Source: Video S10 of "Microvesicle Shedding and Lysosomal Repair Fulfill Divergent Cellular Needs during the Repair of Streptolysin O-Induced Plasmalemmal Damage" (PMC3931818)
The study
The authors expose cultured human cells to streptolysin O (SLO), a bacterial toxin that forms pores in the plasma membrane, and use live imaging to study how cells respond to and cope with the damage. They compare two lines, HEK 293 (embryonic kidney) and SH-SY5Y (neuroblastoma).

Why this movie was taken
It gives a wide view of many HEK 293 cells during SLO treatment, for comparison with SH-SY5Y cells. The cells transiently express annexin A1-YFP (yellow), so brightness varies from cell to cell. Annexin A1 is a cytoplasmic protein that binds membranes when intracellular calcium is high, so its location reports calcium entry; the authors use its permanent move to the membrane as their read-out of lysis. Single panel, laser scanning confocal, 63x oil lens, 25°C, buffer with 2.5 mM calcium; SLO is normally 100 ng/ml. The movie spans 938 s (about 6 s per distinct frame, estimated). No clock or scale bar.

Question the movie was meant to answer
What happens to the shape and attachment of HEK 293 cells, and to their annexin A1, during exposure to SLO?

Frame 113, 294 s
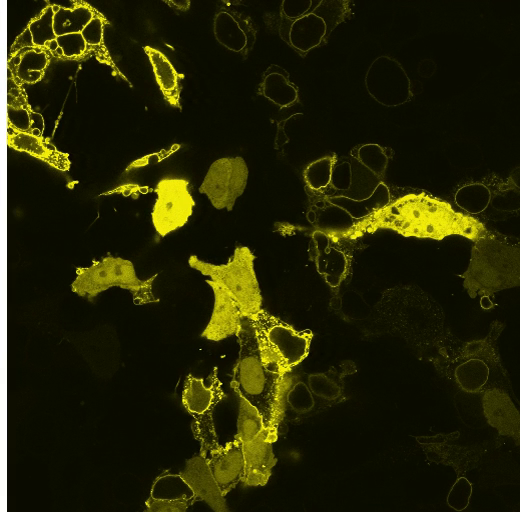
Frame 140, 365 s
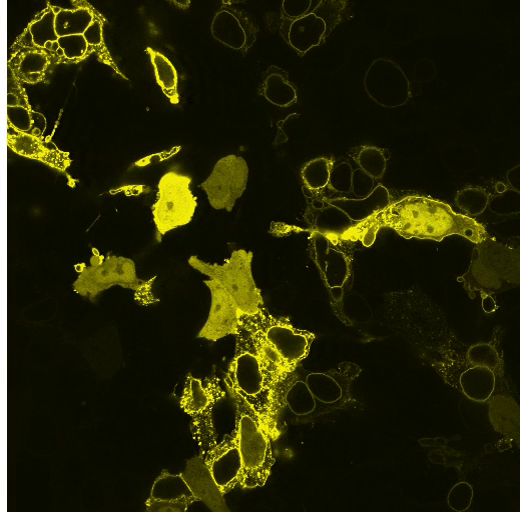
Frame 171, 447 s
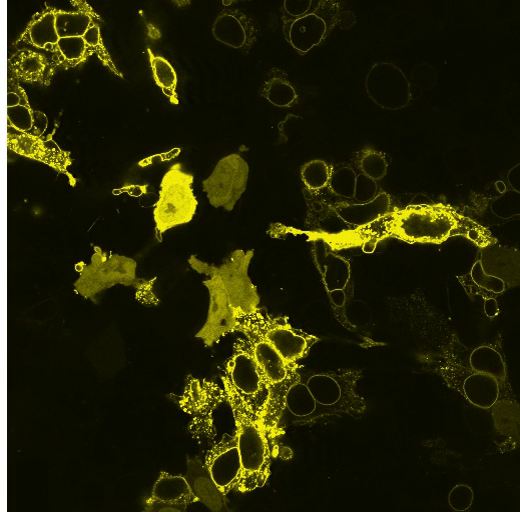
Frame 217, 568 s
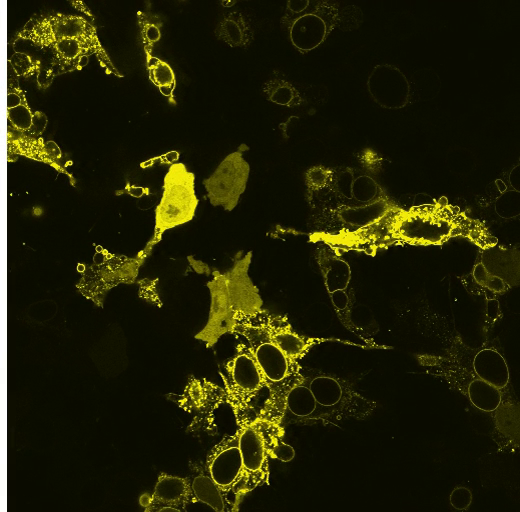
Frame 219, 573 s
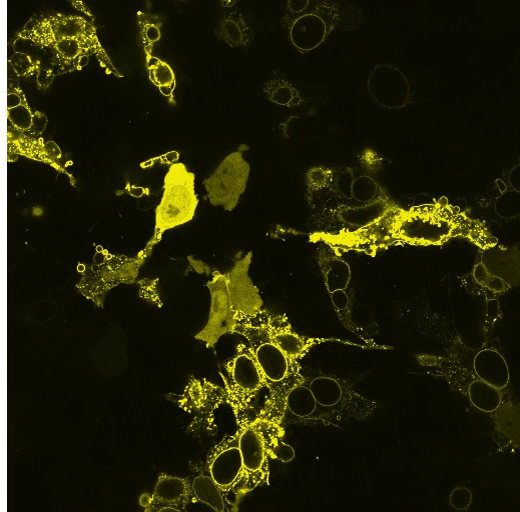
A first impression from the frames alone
Whole-cytoplasm annexin response reverses, then the cell fails permanently. Frames and earlier notes: annexin partly leaves the cytoplasm from about 368 s, returns by 413-426 s, then the process turns hollow at about 444 s and the body drains for good by about 486 s. Inference: repair succeeded transiently, after which new pores, exhausted repair or calcium spreading from the process overwhelmed it. A large translocation is therefore not a commitment point. The second failure starting in the process suggests that thin extensions, with high surface per volume, are weak points.

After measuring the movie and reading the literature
One toxin-hit cell recovers, then fails
One kidney cell under attack by a pore-forming toxin moved much of its calcium-sensing annexin onto membranes for under a minute, recovered almost fully, and then failed for good, while the thin process thought to start the second failure belongs to a neighbour that survived.

The tests that would settle cause, a calcium dye, permeability dye, labelled toxin and washout, cannot be run on this movie. What follows is one cell seen, with mechanism inferred.

Annexin A1 binds membranes when calcium is high. In this field about 27 of 33 sampled cells lose their smooth annexin and about 6 keep it. Clear body-wide recovery before failure was seen in 1 of about 27. That cell is the first reader's bean-shaped cell, and its recovery is real. Between 365 and 388 s its cytosol lost about 43% of signal, and by 420 s it was back to about 88%. Its rim rose from 71 to 162 and fell again while a bleb's lumen emptied and refilled. Neighbours changed little and no frame jump came before the dip, so focus is an unlikely cause. A cluster point that seemed to dip and recover proved to be a moving cell edge.

The second phase was partly misread. The process that turns hollow at 447 s is the tail of the bright neighbour, whose body survives. This meets the reader's own refuting condition and removes the weak-extension argument. The bean cell was not drained by 486 s: it fell from about 446 s, paused near 491-522 s, was granular by 567 s, and its nucleus lost signal only after about 600 s. Nor was the dip its first damage, because a piece of it had already translocated by about 262 s.

At the contact, the tail, the contact spot and the rim change within about 10 s. In the first event the order was the other way, bean first. One pair sampled every 6 s cannot show passage of damage; shared toxin exposure or touch explains it equally.

Elsewhere, 0 of 5 opened movies show recovery then failure. Two of five show some reversal: one neuroblastoma cell body, partial, in S11 and one bleb, twice, in S6. None was seen by eye in the no-toxin control.

The source paper already shows annexin leaving and returning in a neurite, a HEK 293 protrusion and blebs (Figs 4, 5), and a body that stays sealed after its protrusion breaks (Fig 6). It defines lysis as permanent translocation, so reversibility is assumed there. What is left as new is a larger extent and later failure, in one cell. A 2009 paper likely to be closer was not opened. This is a clear example of known behaviour, of modest interest.

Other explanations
1. Focus, drift or display scaling, about 3%: against, rim gains as lumen falls, nucleus and neighbours nearly steady, no jump before the dip.
2. Calcium store release, or pumping with pores still open, about 20-25%: no calcium source or permeability was imaged, so not excluded.
3. Calcium or damage passing from the neighbour's tail triggers the second failure, about 15%: for, tail hollow 447 s, contact spot brighter 452 s, bean rim brighter 452-460 s. Against, n = 1 pair, 6 s sampling, no shown continuity, the two cells keep very different brightness; in the first event the bean began at about 370 s, before the tail tip dimmed at 384 s; shared toxin exposure or contact explains it equally.
4. The process as the cell's own weak extension, about 5%: it belongs to the neighbour.
5. Exhausted repair versus new pores: cannot be told apart.

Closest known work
Nearest opened: PMC3931818 (the source, opened): same toxin, reporter and line, with the same reversal in blebs and protrusions; left as new is only the larger extent (one HEK 293 cell body) and later failure of the same cell, n = 1. PMC6024578 (passages read): annexin A1's high calcium threshold and graded repair; no such sequence in the passages read. Babiychuk et al. 2009 (Cell Death Differ, calcium switch between repair and lysis), ref 24 there, is probably closer but was not found and not opened, so novelty against it is untested. PMC8926344 and PMC12847973: search results only.

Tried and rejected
Correction to my first version: the box called 'dim background cell' was empty background, and the cluster box lay on a cell edge; replaced by on-cell points. A first set of points was misplaced and its script stopped; discarded. Counter-candidate: cluster point cl175a fell 178 to 43 and returned; inspected, it is a moving edge of a smooth cell. The block survey gave many moving-edge hits. The component survey gave three distinct main-movie hits; the bean cell is the only clear reversal and the other two lie over cells already translocated. Right-edge cell: translocates, no reversal in frames seen. S1 hits in the bottom strip: no clear translocation; other S1 hits and early S11 hits not inspected. Tail tip dimming 107 to 73 in the first event: widens with no bright rim, not accepted.

